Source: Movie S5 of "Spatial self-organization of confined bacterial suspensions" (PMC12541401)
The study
The authors sandwich droplets of swimming, GFP-expressing E. coli (W3110) between two oxygen-impermeable glass plates 130 µm apart, at 30 °C, and follow cells, dissolved oxygen and fluid flow. Oxygen can enter only from the air-liquid interface at the droplet perimeter. Droplet size and cell concentration are varied.

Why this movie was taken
To view cells and oxygen together in one small, concentrated droplet (by the matching figure, radius 1.4 mm, 4 × 10^10 cells/mL, apparently in motility buffer, in which cells do not proliferate). Left: depth-averaged bright-field; darker means more cells. Right: red fluorescence of a ruthenium oxygen probe in micelles, optical slice about 100 µm thick; oxygen quenches it, so darker means more oxygen. Light scattering by dense cells can also dim the probe signal. Imaging starts about one minute after the droplet flattens. No clock or scale bar is visible in the frames supplied; the frame interval of this movie is not stated.

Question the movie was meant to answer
How are cells and dissolved oxygen distributed across the droplet over time, and are the two related?

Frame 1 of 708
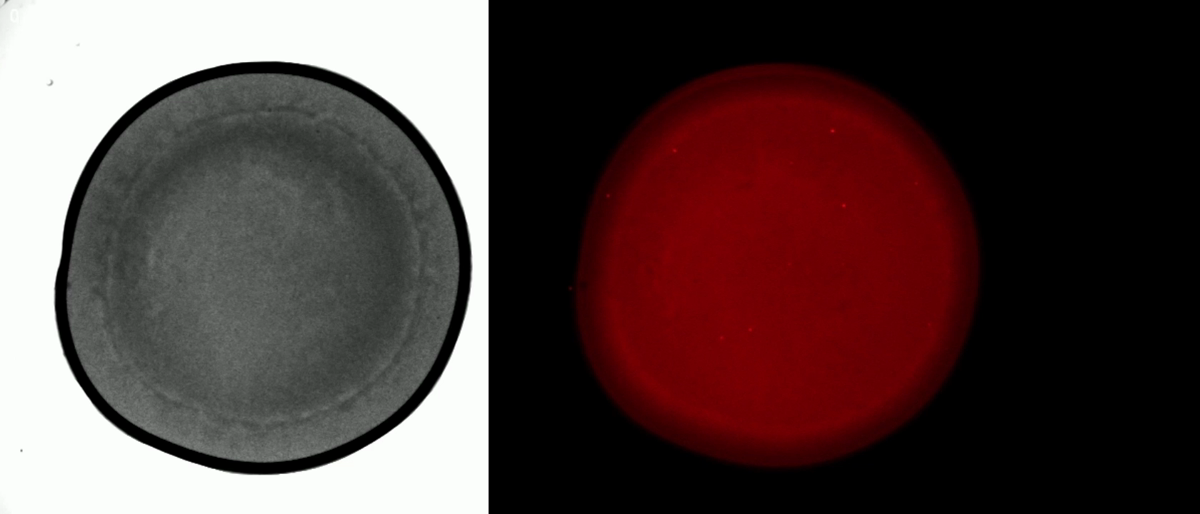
Each E. coli cell in this droplet both consumes oxygen and depends on it. Respiration passes electrons to oxygen and pumps protons outward, and the proton motive force this creates turns the flagellar motors. From other work, E. coli also senses oxygen and energy state through Aer and Tsr, swims toward favourable levels, and slows when oxygen is gone and little can be fermented. Oxygen enters only at the perimeter, so diffusion inward competes with respiration. The experiment asks how that balance and the cells' movement shape each other, with little or no growth to confuse the count.

The population has already split the droplet into two zones. The probe is quenched only in a rim roughly 200–300 µm wide, while its brighter, nearly even signal inside indicates oxygen-poor fluid. At this density, respiration could plausibly exhaust dissolved oxygen within seconds to tens of seconds, before imaging began. Meniscus curvature may add to the dimming at the very edge.

The cells are also uneven: a thin, slightly wavy sparse line lies near the inner limit of the oxygenated rim, with a denser, lopsided ring just inside it. Cells probably began redistributing around the oxygen front, perhaps slowing where oxygen runs out, but spreading flow during flattening could also contribute. The black outline is refraction at the meniscus, not cells.

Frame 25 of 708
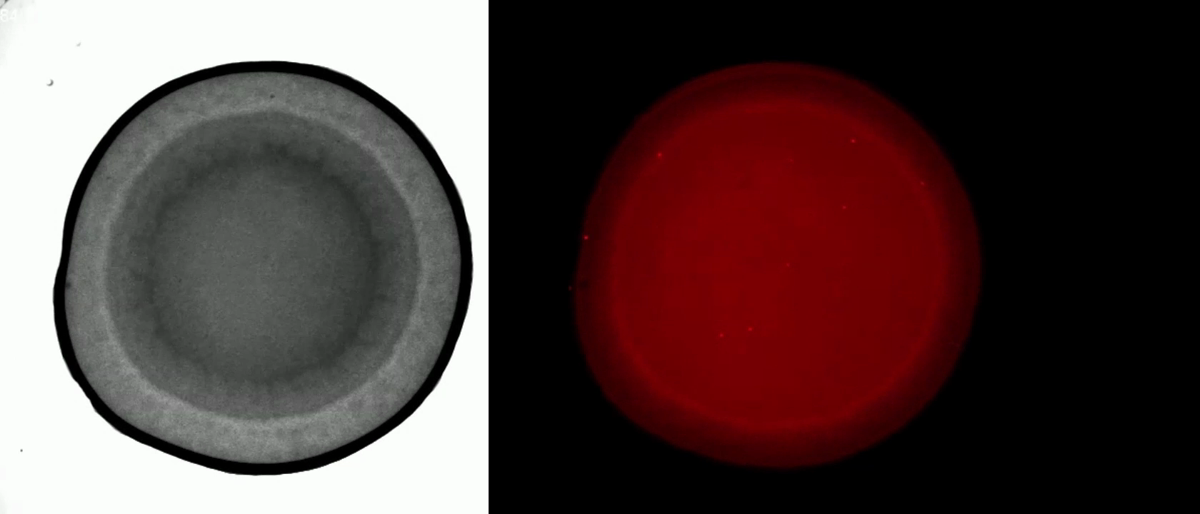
The oxygenated rim is emptying of cells, and a sharply bounded, oxygen-starved interior is forming. The rim's absorbance falls by nearly a quarter, and the ragged sparse line has given way to a nearly circular edge with dense suspension inside. That edge lies close to the inner limit of probe quenching, about 300 µm from the perimeter. The oxygenated rim widens by some 30 µm; fewer cells there would respire less, letting oxygen reach further in. Reduced scattering should brighten the probe, so its dimness there supports real oxygenation.

This is the opposite of simple attraction to oxygen. Probably oxygen-powered swimmers wander across the front, lose proton motive force and slow, as E. coli do in sealed chambers once oxygen is exhausted (PMC10344923), so more enter than return. The interior darkens much less than the rim clears, however, so capture is inferred rather than counted. The rim is palest just outside the edge, as expected if the nearest cells are captured first.

The denser ring has moved roughly 130 µm further inward and developed fine radial streaks, which slowing at the front alone does not explain. Flow may be carrying cells: specks near the rim seem displaced, while several in the core stay put.

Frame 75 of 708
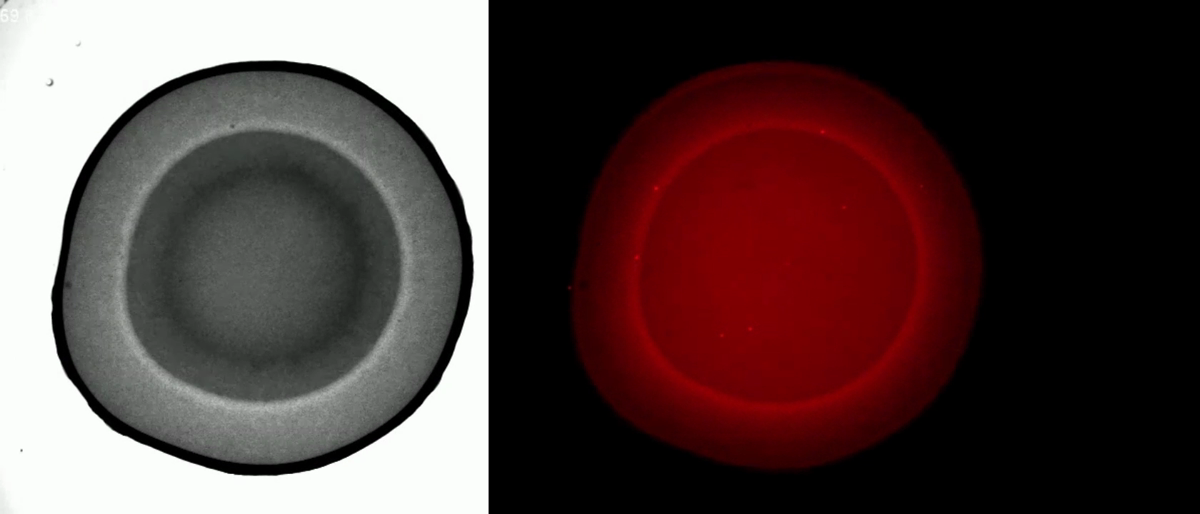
The anoxic core is compacting, but it is no longer clearly gaining cells. Its edge has advanced roughly 120 µm inward as a smooth circle, removing over a fifth of its area, while the band between edge and inner ring has darkened with cells. Yet the widening rim keeps about the same average density and so holds roughly a third more cells than before. The core therefore probably loses some cells at its edge while those remaining are packed closer; swimmers may still be captured there, but not enough to outweigh the loss.

Oxygen follows the edge only part of the way: a given level of quenching moves some 45 µm inward. The probe is now brightest just outside the dense edge, dimming gradually toward the perimeter. Oxygen therefore seems to run low before the edge, so I would no longer equate edge and front exactly. The slightly dimmer core probably reflects scattering by packed cells, not oxygen.

One bright speck travelled from near the perimeter to the edge and stopped, while core specks stayed put. If specks are passive, swimmers may stir the rim and leave particles at a quiet core. The inner ring also contracted and its streaks blurred, perhaps through slow density-driven flow.

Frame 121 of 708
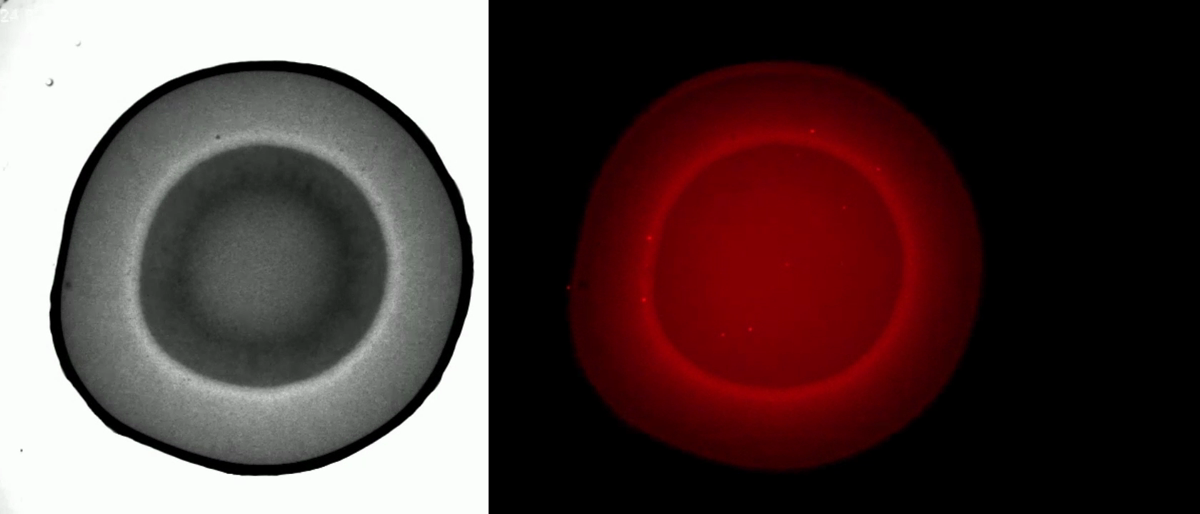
The core keeps compacting while losing cells to the rim. Its edge has retreated roughly another 90 µm, nearly a fifth less per frame than before, and the inner ring contracted by about 75 µm, so edge and ring move in almost together. The band between them has darkened, so cells are being packed closer there. Yet the enlarged rim holds more cells at an unchanged average density, so the edge is probably releasing cells as it moves rather than sweeping all of them inward. Radial streaks have reappeared on the ring, which again hints at slow flow driven by density.

In the rim, cells are sparsest beside the edge and increasingly dense toward the perimeter, while probe signal falls outward in step. Oxygen and swimmers thus increase together there, as expected if released cells climb the oxygen gradient by aerotaxis, although exchange with the core could also thin the cells beside it.

I would revise my idea that particles stop at the edge: several specks just outside it drift along it counterclockwise, two of them by about 300 µm, while core specks hardly move. Active swimmers probably generate this edge current collectively, against a core that no longer stirs itself; what sets its direction is unclear.

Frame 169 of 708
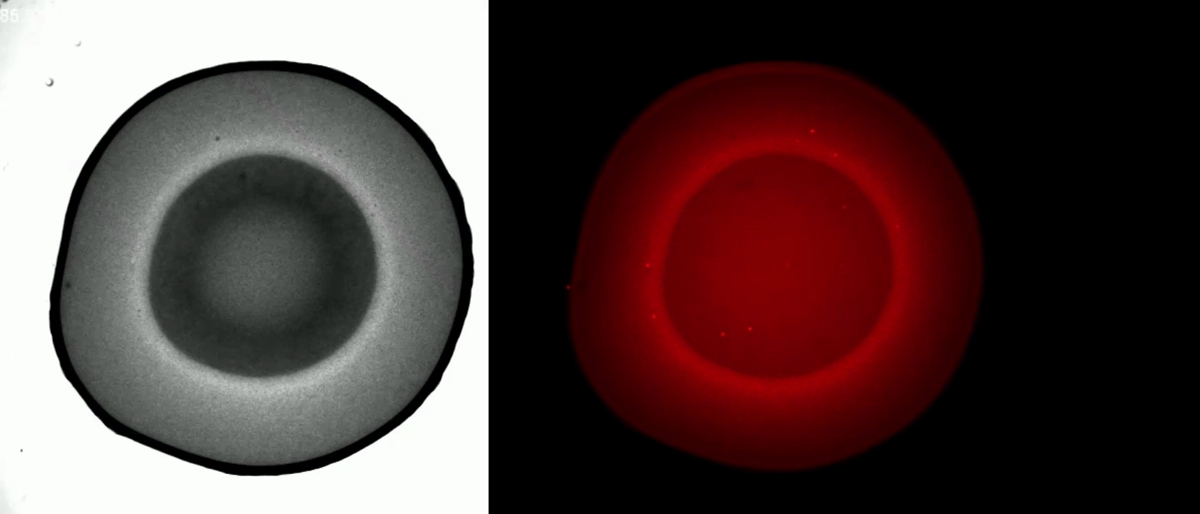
The anoxic core keeps compacting, but more slowly: its edge retreated about 70 µm, roughly 70% of the previous pace per frame. The swimmers are not running out: the widening rim again holds more cells at the same average density. Resistance of the packed cells to further compression could therefore matter more, though nothing here measures it. The dense ring also spread inward, shrinking the paler centre's radius by some 60 µm. Cells there should have little power to swim, so slow density-driven flow or compression probably carries them; core specks stayed put, but they may be stuck to the glass.

The bright probe band outside the edge looks broader, since a given level of quenching moved only about 15 µm inward, so oxygenation lags behind the retreating edge. That weakens my idea that oxygen follows it inward closely. Cells there may still swim on traces of oxygen, since E. coli's cytochrome bd has very high oxygen affinity.

Specks outside the edge drifted counterclockwise again, by about 150–300 µm, then slowed as the edge withdrew from them. The current is probably confined to the edge, although overall weakening is possible.

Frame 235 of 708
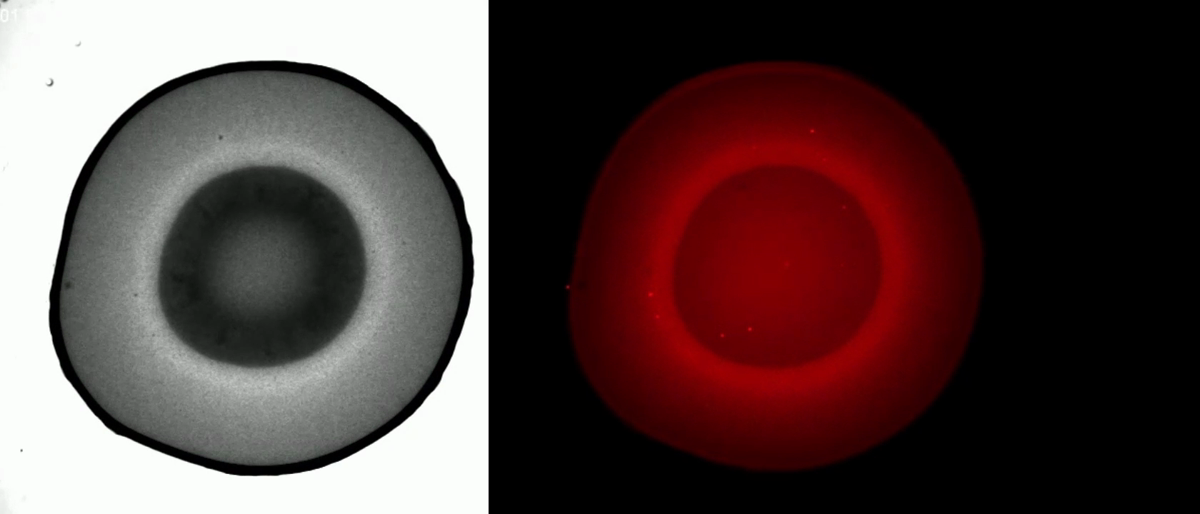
The core is now mainly being compacted, and its shrinkage is at its slowest so far. Its edge retreated steadily by about 65–70 µm, roughly 30% slower per frame than before, and the core lost nearly a fifth of its area. The dense ring darkened while the rim's cell content hardly changed, as expected if similar numbers of cells are squeezed into less space. Swimmers outside probably help: in light-patterned E. coli, a layer of oriented swimmers surrounding a slow region compresses it (PMC10344923). Short, uneven dark patches now dot the ring, perhaps dense plumes sinking, though clumping is possible. The paler centre shrank by about 50 µm in radius.

The cell-poor, probe-bright band outside the edge widened further, so the retreating edge is leaving oxygen-poor fluid behind. Respiring cells in the outer rim probably intercept much of the incoming oxygen; reduced scattering may also brighten the band. The palest fluid no longer touches the edge: a faint cell haze has formed around the whole core, with the palest zone about 120 µm out. Cells may be starting to leave the edge, or entering ones to linger there.

One speck beside the edge drifted about 200 µm counterclockwise while slowing; a neighbour barely moved as the edge withdrew. Both support a current confined near the edge.

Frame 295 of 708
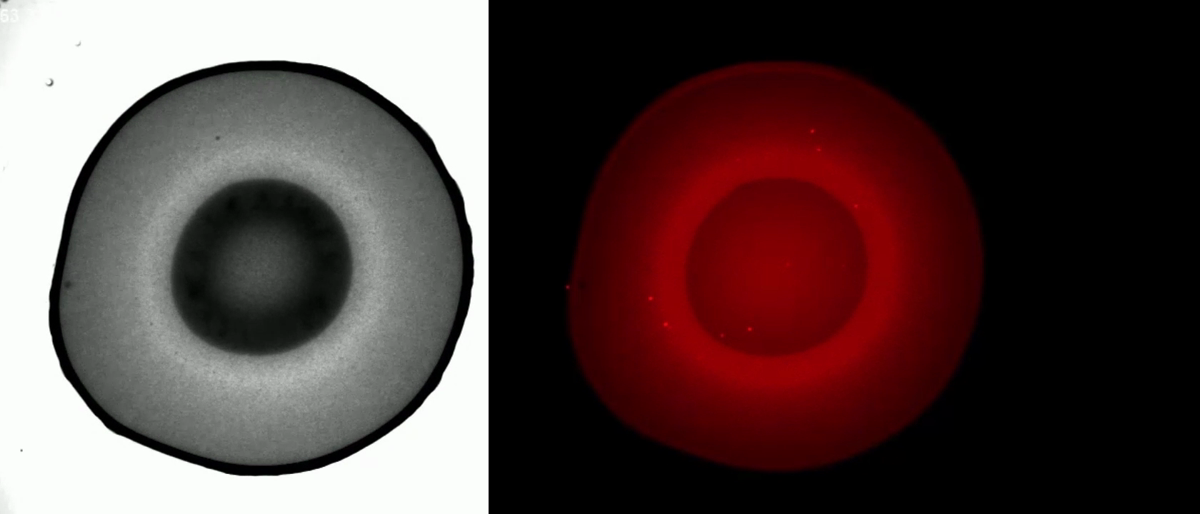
The core's retreat has quickened, and it is again losing cells as well as packing them. Its edge moved in by about 85–90 µm, over 40% faster per frame than in the last interval, and the core lost nearly a quarter of its area. The dense ring narrowed and darkened, with dark patches along it, so cells are still being concentrated; the paler centre shrank slightly. Meanwhile the rim's cell content rose, and the cell haze around the core thickened, leaving the palest fluid some 160 µm outside the edge on all sides. Edge cells are therefore probably swimming or being carried away, faster than others arrive.

One speck tests the boundary. It lay still just inside the core until the edge reached it, then ended about 80 µm outside it, among the swimmers. It was therefore not permanently stuck to glass, and probably began moving once active cells stirred it. Two specks outside crept counterclockwise by under 100 µm, fitting a current that leaves them behind.

The probe-bright, presumably oxygen-poor band widened as the edge withdrew, so oxygen still does not follow it closely.

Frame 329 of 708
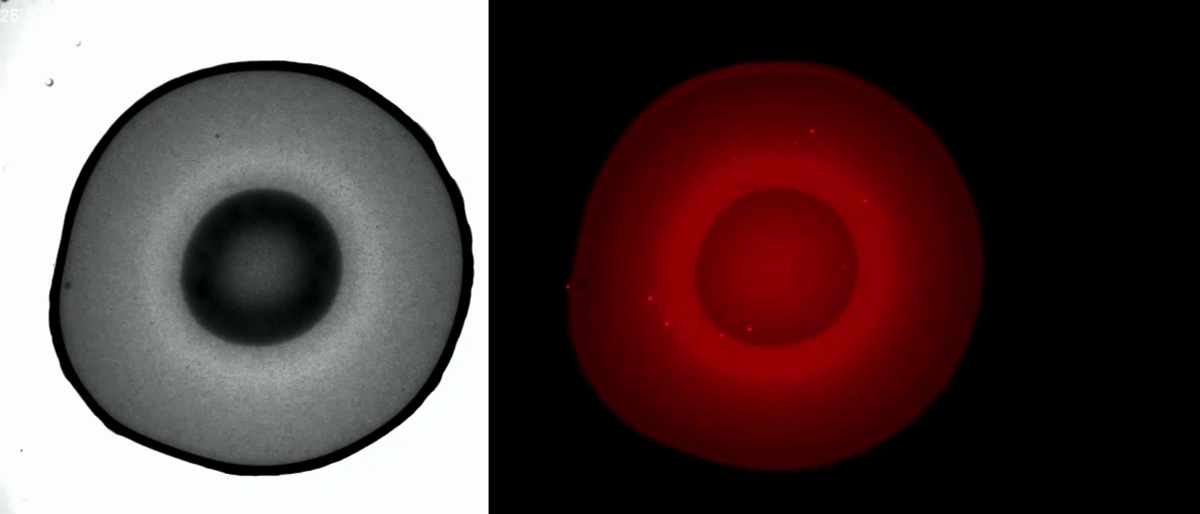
The core is now losing ground faster, and clearly no longer by compaction alone. Its edge withdrew steadily by about 65 µm, roughly 40% faster per frame than in the previous interval, and its area fell by about a fifth. The rim gained cells by more than in the last interval, in fewer frames. The dense ring narrowed and its patches blurred, but it is already so dark that transmitted light can barely show further packing.

Outside, the ring-wide cell haze broadened, pushing the palest part of the rim to about 190 µm from the edge and making it greyer. This fits cells leaving the core, perhaps regaining motility on traces of oxygen or being stirred loose by swimmers; inward-bound cells could contribute. A small dim smudge in the probe signal beside the core is a separate matter: it already lay inside the core, stayed in place as the edge passed it and has no counterpart in cell density, so it is probably something fixed on the glass.

The probe-bright band stays broad, so there is still little sign of substantial oxygen at the edge. A speck overtaken by the edge brightened without moving, supporting scattering as the cause of the core's dimness. Stirring does not dislodge every particle, while another speck beside the edge drifted about 70 µm outward.

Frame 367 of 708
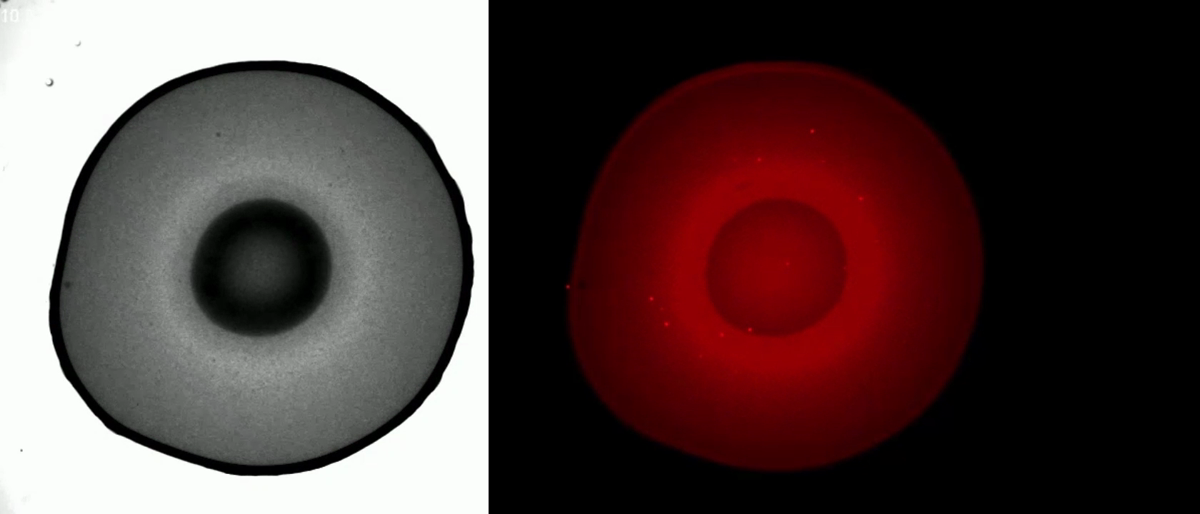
The core is losing area steadily and shedding cells. Its edge withdrew about 70 µm, at nearly the same pace per frame as before, removing roughly a quarter of its area. The paler centre shrank slightly within an opaque ring, so some packing may continue.

The cell haze around the core has darkened and broadened slightly, while the palest part of the rim moved in with the edge, staying about 200 µm outside it. A haze that travels with the edge is what cells released there and then dispersing would produce, whether swimmers carry them off or they regain motility; the rim's cell content rose again. Inward-bound cells could still contribute. The probe remains bright there, so substantial oxygen has not evidently reached the edge; any revival may rely on traces.

One speck drifted about 260 µm counterclockwise and somewhat inward, some 270–300 µm outside the edge, past a neighbour that was probably stuck to glass. I would therefore no longer confine the current to the edge. A core speck stayed still as the boundary reached it.

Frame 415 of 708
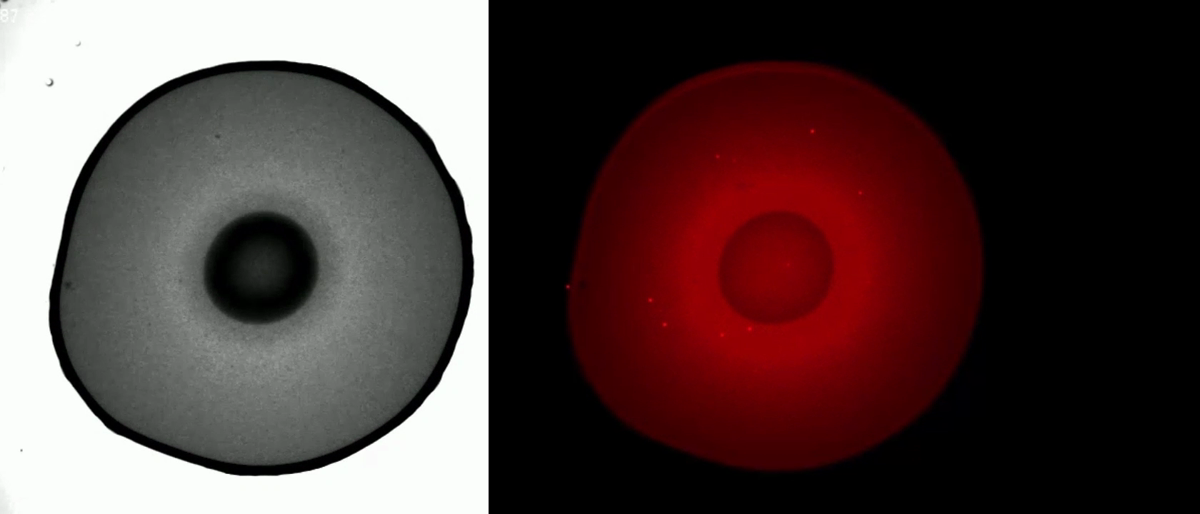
The core is now probably giving cells back to the swimming population. Its edge kept its pace, withdrawing about 85–90 µm and removing about a third of the core's area. The haze outside it darkened, and the palest band beyond became greyer and less distinct. Swimmers are thus spreading more evenly through the rim, as expected if cells detach at the edge and disperse. Inward capture alone should have cleared this region further. The paler centre also darkened and narrowed, however, so cells still seem to be packed or carried inward within the core.

The probe stays bright around the core, with no clear oxygen front reaching the edge. Mechanical erosion by swimmers therefore remains at least as plausible as revival by oxygen, though traces could suffice.

One speck drifted about 290 µm counterclockwise and ended some 120 µm further from the centre, confirming flow well outside the edge. Another, exposed as the edge passed, barely moved and may be stuck to glass.

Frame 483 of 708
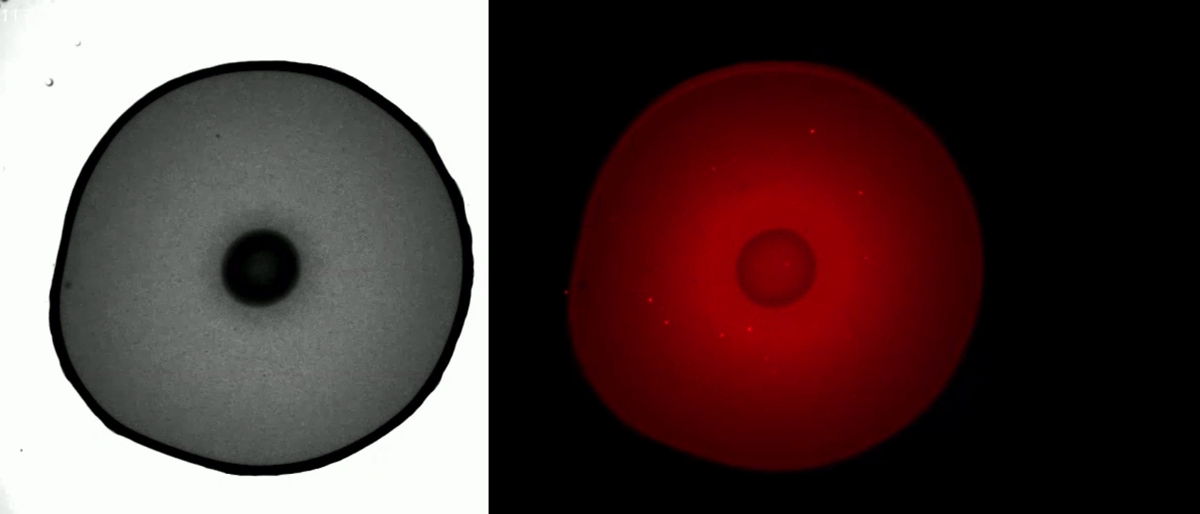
The immotile core is still being dismantled from its surface. Its edge withdrew about 120 µm at a nearly constant pace, the same per frame as before, and the core lost just over half its area. That steadiness fits cells being detached layer by layer, whether swimmers strip them off or they regain motility. Released cells would explain why the rim has become greyer and the pale band beyond the haze has almost vanished. The haze remains close around the edge, probably where detached cells have yet to disperse. The core's centre darkened almost to the level of its ring, so cells probably still spread inward or pack there.

The probe-bright zone contracted slightly toward the core, so oxygen may reach further in, although extra scattering could contribute. No clear quenching reaches the edge, so traces of oxygen or mechanical erosion remain possible.

The counterclockwise current persists: a faint speck some 300 µm outside the edge was carried that way by about 260 µm in a smooth path. A second speck moved back and forth, then settled some 60–80 µm further inward, so the flow also fluctuates. Most others stayed put and may be stuck to glass.

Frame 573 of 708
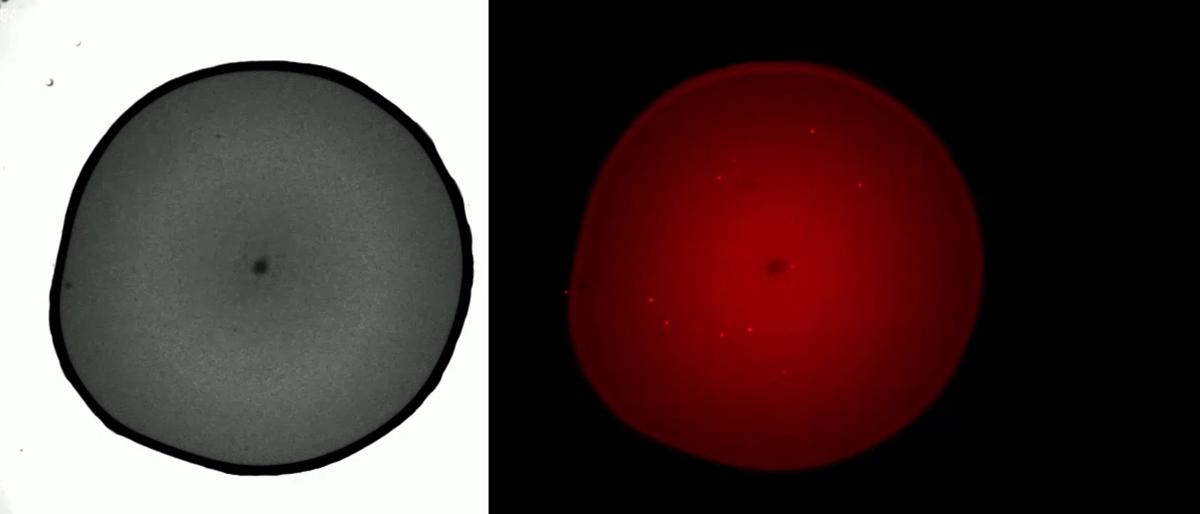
The immotile core has almost dissolved, returning nearly all its cells to the surrounding suspension. Its edge retreated by about 215 µm, somewhat faster per frame than before, and the last step was nearly twice as fast. That final piece became ragged and translucent, so swimmers probably mixed through it once only a small cluster remained. Compaction cannot explain this: at this cell density, the droplet's cells could not pack into a remnant only about 100 µm across. The suspension around it darkened instead, leaving a broad cell-rich zone about 500 µm in radius, with a paler ring beyond and more cells toward the perimeter.

The probe is still brightest around the centre and dims outward, so the core broke up without visible reoxygenation. Erosion by swimmers, or motility restored by trace oxygen, remains possible; these signals cannot separate them. The dim disc in the probe signal shrank with the core, supporting scattering as its cause. Oxygen now varies smoothly while cells are much more evenly spread, so low oxygen alone no longer marks where cells accumulate densely.

